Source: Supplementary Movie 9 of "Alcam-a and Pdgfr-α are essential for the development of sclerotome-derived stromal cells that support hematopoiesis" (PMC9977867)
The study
The authors film living zebrafish embryos to study mesenchymal stromal cells near sites of blood stem cell development, and test what the proteins Alcama and Pdgfr-α do in these cells.

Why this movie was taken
It is part of the description of mesenchymal cells in the trunk, around the dorsal aorta (labelled DA) and the underlying axial vein, the posterior cardinal vein (labelled PCV). It is a single-panel confocal time-lapse of a live embryo; no perturbation is mentioned for it. Green is eGFP from a line used to mark mesenchymal cells (pax3a:eGFP or ET37:eGFP; which one is not stated). Red outlines the vessel walls, probably kdrl:ras-mCherry, a membrane-bound endothelial marker, but the available text does not confirm this. The printed clock (h:min:s) runs from 0 to about 16 h 54 min, about 6 min per frame. The embryo's age at the start and the scale bar length are not given.

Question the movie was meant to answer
Where are the green cells relative to the aorta and vein, and how, if at all, do they behave over time in the space beneath the aorta?

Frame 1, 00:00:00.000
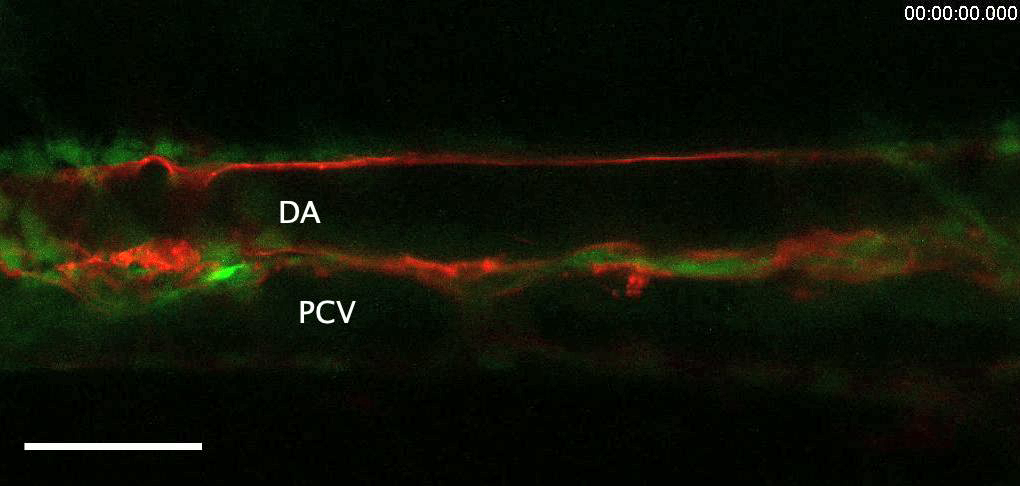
The mesenchymal stromal cells here occupy the narrow seam between two parallel axial vessels, the dorsal aorta and the posterior cardinal vein. In zebrafish generally, cells in the aortic floor become haemogenic, bend out of the wall into this sub-aortic space as blood stem cell precursors [PMC6105311], and mostly enter the vein to seed the caudal haematopoietic tissue. Trunk mesenchyme, much of it from the sclerotome, surrounds the aorta and can supply mural and stromal cells, so the movie asks whether eGFP cells merely line this route or move and reshape within it.

At the start, the vessels already have open lumens. Endothelium, reported by the probable kdrl marker, forms a thin, smooth aortic roof, whereas the aortic floor and venous roof make a thicker, uneven layer with dense patches. Those patches could be vessel wall cut obliquely, or endothelial or emerging blood cells; one frame cannot decide. The eGFP cells are already in the seam: one bright, spindle-shaped cell lies beside the largest patch, and fainter, elongated cells stretch along the vessels further on. The spindle cell is at least twice as bright as the rest, so it may not be typical stroma; if the line is pax3a:eGFP, its strongest cells are mostly neural crest-derived, including pigment cell precursors. Other eGFP cells cluster above the aortic roof, so the mesenchyme is not restricted to the ventral side. Whether any of these cells migrate cannot be judged yet.

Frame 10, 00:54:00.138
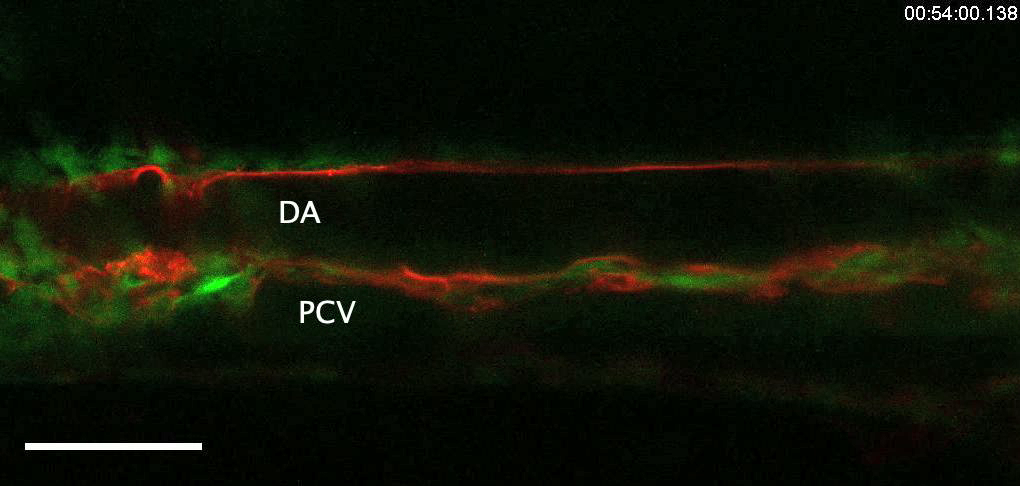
The eGFP stromal cells hold their places in the seam while reshaping, so over this first hour they behave more like resident cells than migrating ones. The bright spindle cell stays beside the large endothelial patch, but its body lengthens gradually and its tapered ends become clearer, one reaching up toward the aortic floor and the other running along the venous roof. It is probably extending protrusions over its neighbours, though a slight focus shift could reveal processes already there. Next to it, the patch looks looser, with eGFP cells showing between its strands.

The mobile element is different. The granular, kdrl-like cluster beneath the venous roof was not fixed wall: it shifts along the vein by 12 min, appears as scattered pieces at 24 min, and is gone by 36 min. It could be a blood precursor, a phagocyte carrying labelled material, or fragments of a dying cell; its granularity makes healthy stem cell entry uncertain. The aortic roof stays smooth, and the vessels' slight shared displacement is drift.

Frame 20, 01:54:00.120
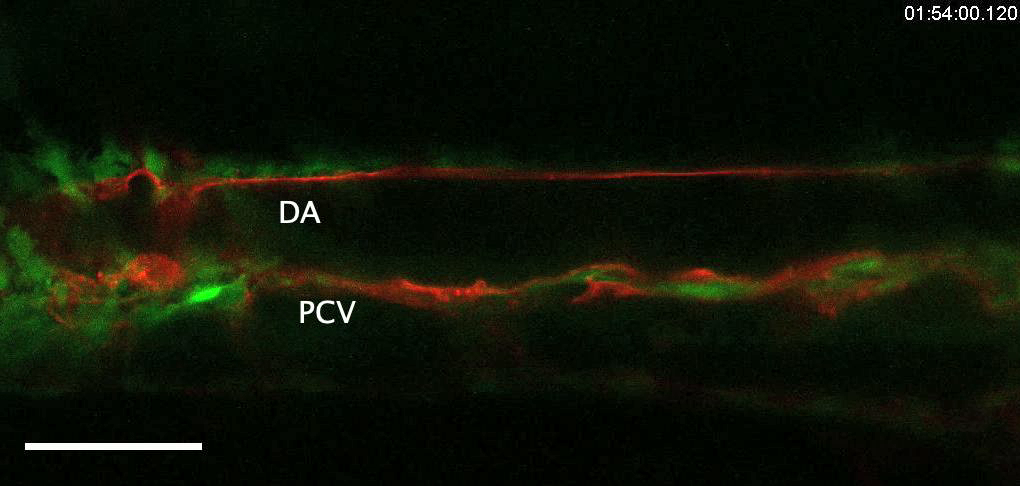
The dense kdrl-like patch above the spindle cell is consolidating into what looks like one rounded body. An oval outline is already visible by 1:06 and sharpens by 1:54 as the strands beside it thin, so the loosening I noted earlier was probably this body separating from its neighbours. Over the same hour a dim kdrl band becomes clearer between the patch and the arched vessel profile at the aortic roof, crossing the aorta's flank. The patch could therefore be the foot of a vessel passing beside the aorta, perhaps a venous intersegmental connection; elsewhere, such sprouts leave the cardinal vein from about 30–32 hpf [PMC6737902]. An obliquely cut aortic side wall, or an emerging blood precursor rounding in the seam, remains possible. The body has not moved away.

The eGFP spindle cell stays beneath it through the hour. Its body becomes somewhat more compact while its long trailing process and forked opposite end persist, as expected of an anchored cell adjusting its shape. Further along the seam, eGFP cells remain sandwiched between endothelial layers, whose surfaces develop small knobs, perhaps local membrane remodelling.

Granular kdrl-like material appears briefly in the aorta at 1:12 and at separate sites in the vein at 1:24 and 1:36–1:42. These are probably passing or briefly lodged cells or fragments; their origin was not captured.

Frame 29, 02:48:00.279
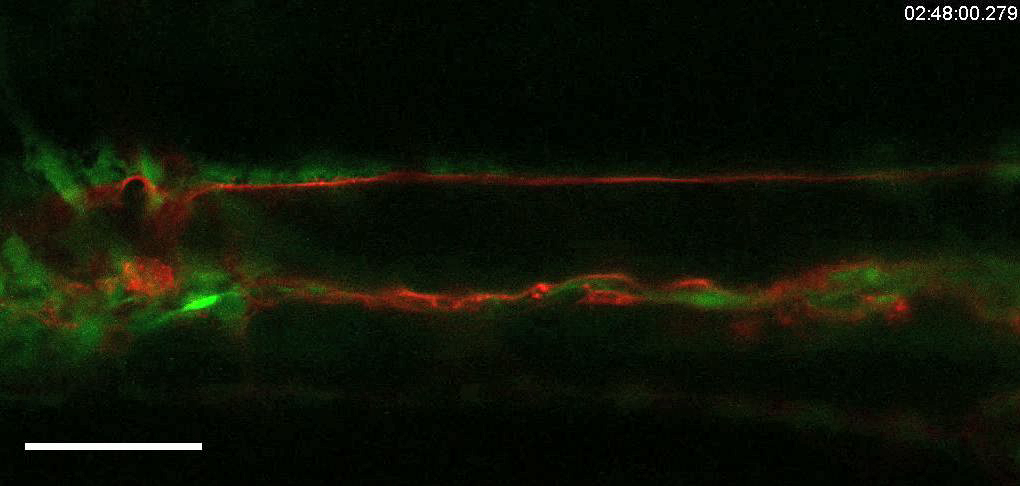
The eGFP stromal cells remain resident while kdrl-like cells or fragments come and go along the vein beside them. The spindle cell keeps its place against the venous roof through the whole interval, with only slight shortening, and the eGFP cells further along stay wedged between the endothelial layers.

Granular clusters appear beneath the venous roof at two main sites by 2:12, occupy different, smaller sites at 2:24, have nearly gone by 2:30, and appear further along at 2:36. Such rapid turnover suggests blood-borne cells or debris briefly catching on endothelium, perhaps labelled phagocytes; nothing links them to release from the seam. A faint streak inside the aorta at 2:12 could be a labelled cell smeared by flow during scanning.

The oval patch above the spindle cell stays put under the dim kdrl band. The strands beside it keep thinning, so by 2:48 it stands out as a compact, speckled oval. Its fixed position at the foot of that band favours part of a vessel over a cell about to be released, although a lodged cell with internalised label would look similar.

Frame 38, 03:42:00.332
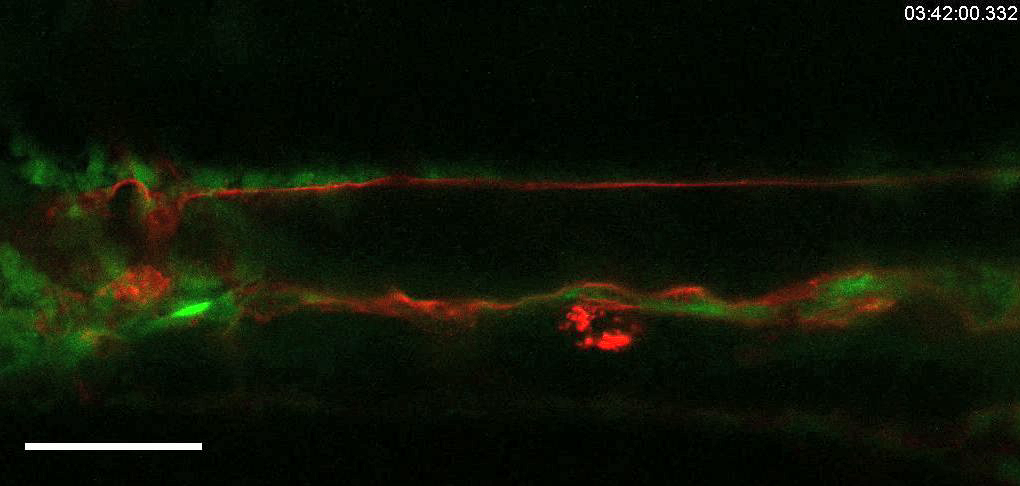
Mobile kdrl-like cells are using the venous roof as a surface to move along, while the eGFP stroma above them stays put. A compact, bright cell with a tapered end appears beneath the bulge of the seam at 3:06, rounds into an oval by 3:12 and travels on toward the spindle cell, covering rather more than half an aortic diameter by 3:18; it may be one of the bodies further that way at 3:24. Such slow, steady progress while changing shape against the roof fits crawling rather than free flow. At 3:42 a larger cluster of bright granules around dark spaces occupies the vein below the bulge.

That vacuolated look favours macrophages, probably loaded with debris, since mCherry resists lysosomal breakdown; a dying cell remains possible. None is seen leaving the seam.

Next to the spindle cell, the seam itself begins to open: at 3:30 two small kdrl-outlined hollows appear between aortic floor and venous roof, and by 3:36–3:42 they look like one lens-shaped pocket with faint eGFP at its end. Endothelial layers may be parting around stroma there, though a cell in passage or a slight focal change could contribute. The eGFP cells keep their sandwiched positions, the spindle cell changes little, and the speckled oval patch persists.

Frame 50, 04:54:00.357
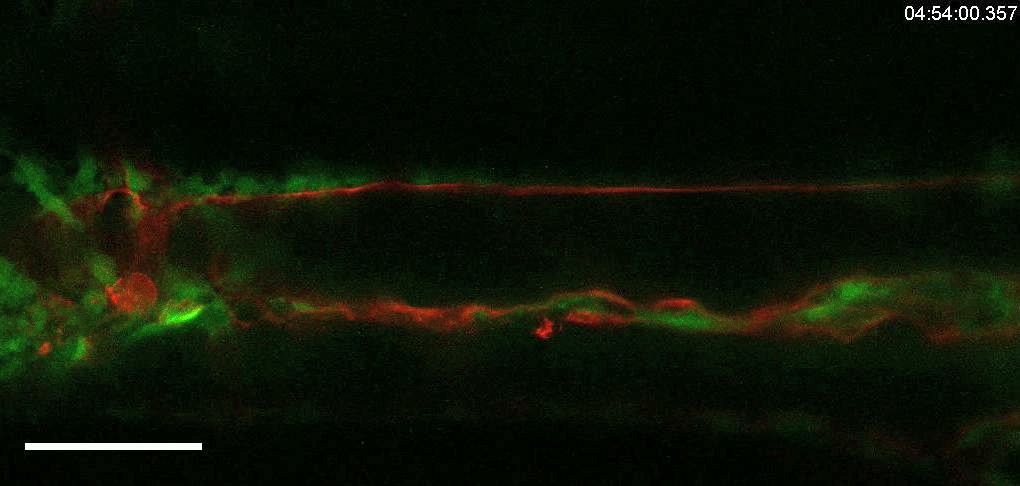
A granular kdrl-like cell appears to pass from the tissue above the aorta into its wall and then toward the lumen. At 4:00 it is a cluster of granules just outside the aortic roof, among the dorsal eGFP cells. By 4:12–4:24 its label gathers on the roof, at 4:36 it hangs on the luminal side as a short stalk, and by 4:42 it is gone, leaving a gap among the eGFP cells. A macrophage entering the bloodstream would fit, although it could have slid over the aorta's flank. Either way, it is a migratory cell that uses tissue as well as vessel, not purely blood-borne debris.

The cluster under the bulge tightens against the venous roof from 3:54 and, after 4:12, a similar body moves toward the spindle cell step by step, covering about one and a half aortic diameters by 4:30, again as if crawling. Other clusters at the bulge at 4:42 and 4:54 cannot be linked to it.

The eGFP spindle cell keeps its site, but kdrl-like signal overlaps it from about 4:00, and by 4:30–4:54 a kdrl-outlined oval sits in its upper side, so its body looks thinned to a crescent. The stroma may be cupping a cell or a fold of vessel wall. The neighbouring hollow pocket persists until about 4:42. The patch above becomes rounder, with coarse bright granules on one side by 4:48, and has not left.

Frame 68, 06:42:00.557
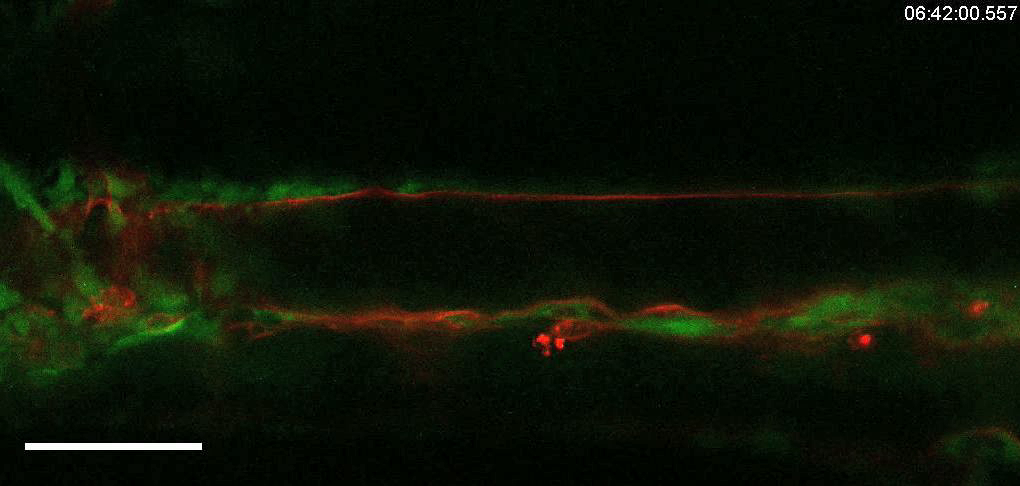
The rounded kdrl-like body above the spindle cell changes texture in place rather than being released. It stays at the foot of the kdrl band on the aorta's flank, nearly constant in size, while its smooth outline becomes irregular and its brightest signal falls by about a quarter by 6:42. Some of that dimming is shared by the vessel walls. A vessel foot changing shape, or a lodged phagocyte, fits better than an emerging blood precursor.

The eGFP spindle cell keeps its place and continues to cup the kdrl-outlined oval, which is sharpest from 6:06 to 6:42, while its own eGFP starts to fade. This could be stroma wrapping an endothelial or blood precursor cell, or just a fold of vessel wall. A similar hollow oval becomes clear at the venous roof under the bulge by 6:24; neither detaches.

Granular cells still turn over within minutes: strung along the roof at 5:12, hanging into the vein at 6:24, clustered under the bulge at 6:42. One with a drawn-out, branching shape lingers beneath the near seam from 5:12 to about 6:00, longer than most, as a crawling phagocyte might. Others overlap the broad far seam at 5:48 and 6:42, perhaps within stroma. The sandwiched eGFP cells stay resident.

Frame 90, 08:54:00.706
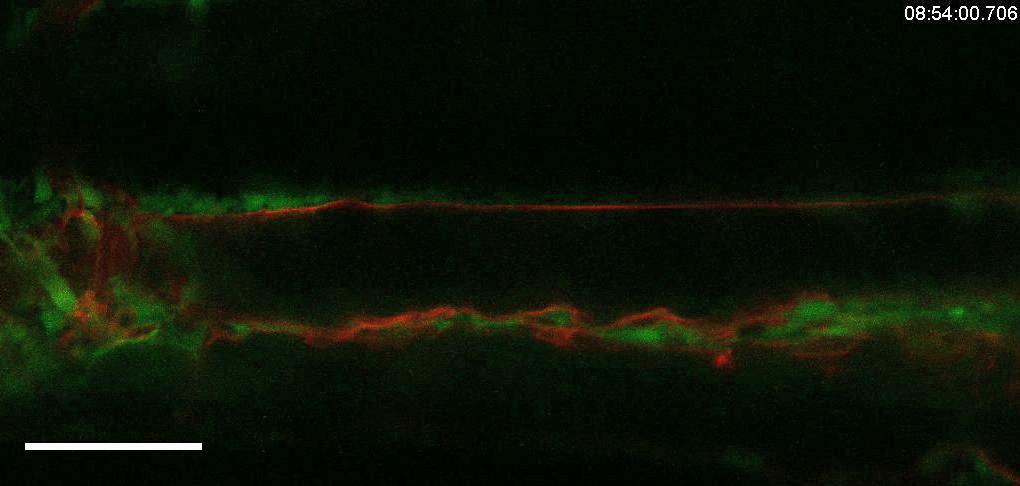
The seam is being remodelled while its eGFP stromal cells stay resident. Endothelium that formed one thick band along the seam nearer the spindle cell opens into undulating strands from 7:48, with faint eGFP between them, probably thin stromal processes, though a small focal change could help separate the layers. Further along, the lens-shaped eGFP cell becomes shorter and more angular by 8:54, filling the space under a sharper peak of the aortic floor. Stroma and endothelium are probably adjusting shape together; which drives the other is unclear.

The spindle cell keeps cupping its kdrl-outlined oval but is thinner and much dimmer, with less than half its early eGFP by 8:54. Beside the patch, another eGFP cell stretched along the aorta's flank becomes brighter and more sharply drawn, without moving relative to its neighbours. The patch itself spreads from about 7:06, to roughly a third larger by 7:36, and contracts again by 8:54, still at the foot of the kdrl band crossing the flank. Such reversible change in one place fits overlapping endothelium at a vessel base, or a shape-changing phagocyte.

A round kdrl-outlined profile fills the arched vessel profile at the aortic roof only at 8:12, probably a passing cell. Granular cells keep turning over along the venous roof, and the hollow oval under the bulge remains attached.

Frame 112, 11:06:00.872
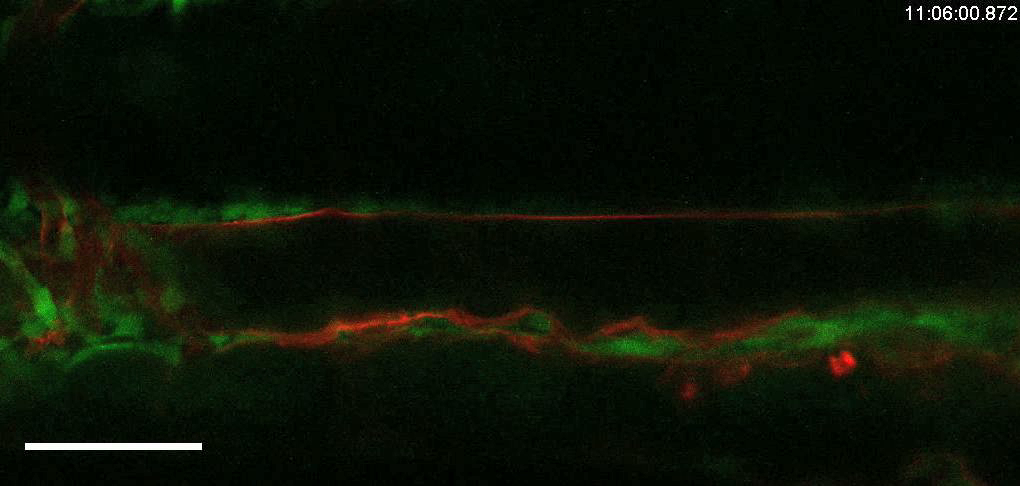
A vessel running beside the aorta becomes recognisable at the same site as the old kdrl-like patch. The patch dwindles and is no longer distinct soon after 10:00, while the dim kdrl band rising from it across the aorta's flank takes on two parallel walls, and a second, oblique band appears next to it. The arched profile at the aortic roof narrows toward parallel walls too. Intersegmental vessels reshaping at their bases would explain all three, so the patch was more likely vessel wall than a blood precursor; movement of the focal plane toward the flank could also reveal these tubes. A round, granule-rimmed body fills the arched profile at 9:36 and is gone by 10:00, probably a passing cell.

The eGFP spindle cell stays at its site but flattens, ending as a long, thin arc over the venous roof. The oval it cupped is distinct at 9:18, narrow and eGFP-lined at 9:36, a flat slit at 10:18, and no longer recognisable by 11:06. That favours a closing endothelial fold over a stably wrapped precursor; no entry into the vein is visible. A neighbouring round outline in the seam at 9:36–9:54 is just as transient. The eGFP cell along the flank brightens further, while staying put.

Further along, the lens-shaped cell lengthens again and another eGFP cell sits in a pocket bounded by endothelium. Granular bodies still turn over in the vein, with fresh clusters at 10:42 and 11:06.

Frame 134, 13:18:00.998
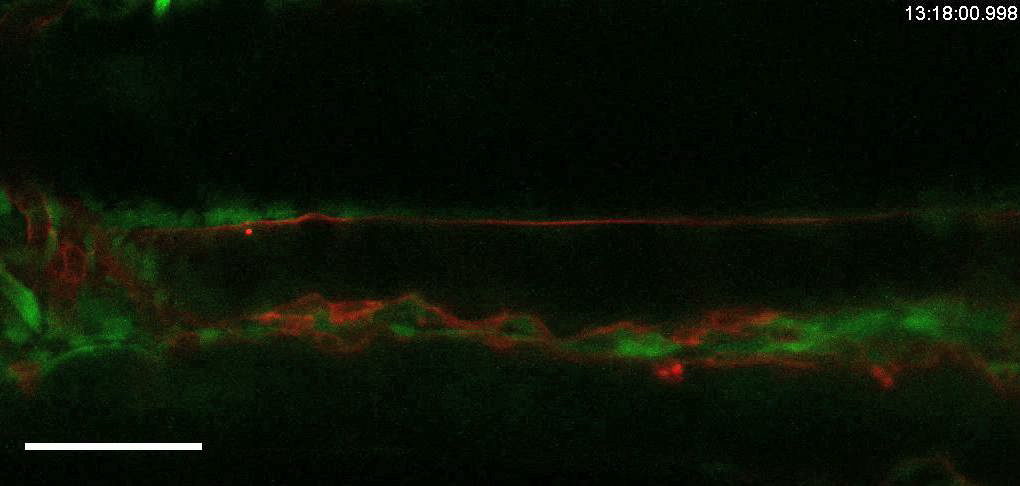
One kdrl-like cell makes the clearest journey so far along the venous roof. A smooth, round body beneath the lens-shaped eGFP cell at 11:42–11:48 touches the roof and advances toward the spindle cell in every frame, briefly trailing small fragments, until it leaves view after 12:48. It covers more than three aortic diameters in an hour, roughly 80–100 µm if the aorta has its published width of about 25–32 µm [PMC8085226]. That pace fits crawling, not free flow. Another granular body stays beneath the lens-shaped cell from about 11:54 to the end, so these visitors can also hold a site for over an hour.

The seam swells while its eGFP cells stay put. Nearer the spindle cell, the aortic-floor band encloses a kdrl-outlined oval by 12:54 and becomes an angular network with eGFP-filled gaps by 13:18; the venous roof beneath sags into a pouch. Beyond the lens-shaped cell, a speckled kdrl-like swelling appears on the aortic side by 12:30 and flattens by 13:18. The near swelling arches up into the aorta, whereas zebrafish haemogenic cells bend toward the sub-aortic space [PMC6105311], and neither releases a cell, so wall folding is more likely. Stroma in the pocket becomes taller under the rising floor.

Kdrl-outlined ovals lie inside the tube on the aorta's flank at 11:30 and 13:00–13:18, probably cells passing through an open vessel. A tiny particle clings to the aortic roof for an hour.

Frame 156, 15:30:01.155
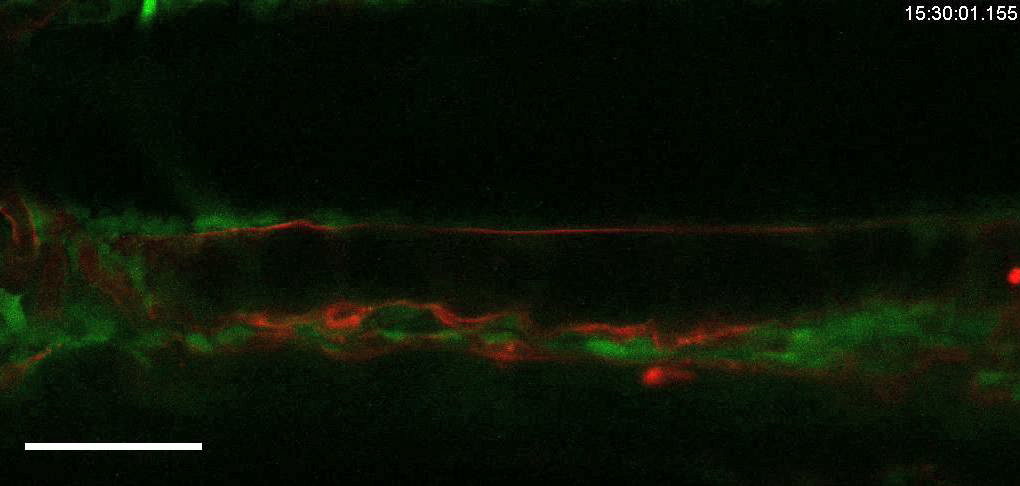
A granular kdrl-like cell appears to leave the vein and settle inside the stroma-filled seam. It waits beneath the lens-shaped eGFP cell until 13:42, moves toward the spindle cell as a two-lobed body by 14:00, and then creeps along the venous roof as a mass of granules. At 15:12 it presses against the roof, at 15:18 a thin kdrl line covers it, and by 15:24 it lies within a kdrl-bounded pocket beside eGFP stroma. A debris-loaded macrophage crossing the venous wall would fit; passing behind the wall, out of the focal plane, could look similar. The direction is into the seam, opposite to a blood precursor entering the vein.

A second, smoother body enters as a blur at 14:00, sharpens against the roof and advances in the same direction until 15:06, then stalls with a tail by 15:30. It is probably crawling; its smoothness leaves a blood precursor possible, but no exit from the seam is seen.

The endothelial network at the aortic floor keeps a dim-eGFP-filled arch from 14:00, with a kdrl-outlined oval beside it by 15:30. This persistence favours wall remodelling around stroma over imminent cell release. The lens-shaped cell flattens, while the spindle cell's arc fades, perhaps out of focus. A smear in the aorta at 15:06 is probably a circulating cell, but a round, bright body at the far edge descends slowly from near the aortic roof between 15:18 and 15:30, beside a dim kdrl band, so it is not simply carried by flow.

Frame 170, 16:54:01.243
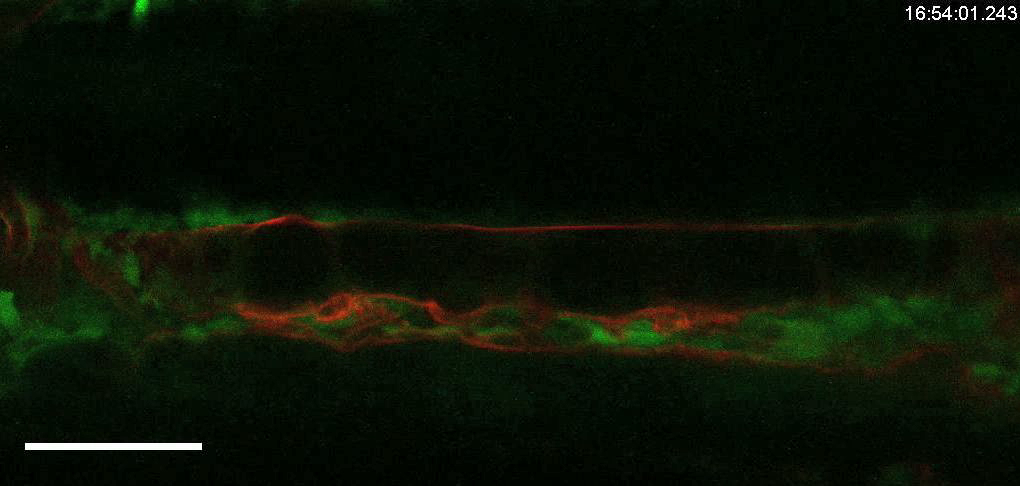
The eGFP stromal cells finish the movie still in the seam, now sharing it with a granular kdrl-like cell. Inside the pocket just above the venous roof, a few granules at 15:36 gather into a bright cluster overlapping eGFP stroma by 15:48–16:00. Some granules reach the venous face at 16:06, the body turns wedge-shaped by 16:24 and is lost by 16:30, leaving a thin, continuous roof. This is probably the visitor that seemed to enter from the vein, so it spent about an hour among stroma; it could then have returned to the vein, flattened or left focus.

At the far edge, the round bright body reaches the height of the seam at 15:42 and lies beneath the venous roof from 15:48 to 16:00, before vanishing. A labelled cell has thus probably passed from beside the aorta to the vein in about half an hour. The dim kdrl band there suggests a route down an intersegmental vessel; a blood precursor or a macrophage is possible, and its path ran partly outside the view.

The smoother body on the venous roof shows separate granules beside a bright core at 16:00 and is gone by 16:06. That weakens the blood precursor option I left open and favours a loaded phagocyte, or a fragmenting cell.

The aortic-floor arch lowers and its neighbouring oval lengthens. The lens-shaped cell becomes angular and two-lobed as a thickened endothelial patch forms above it. Across nearly 17 hours, the stroma looks resident and locally plastic; this movie cannot show whether it guides blood precursors.

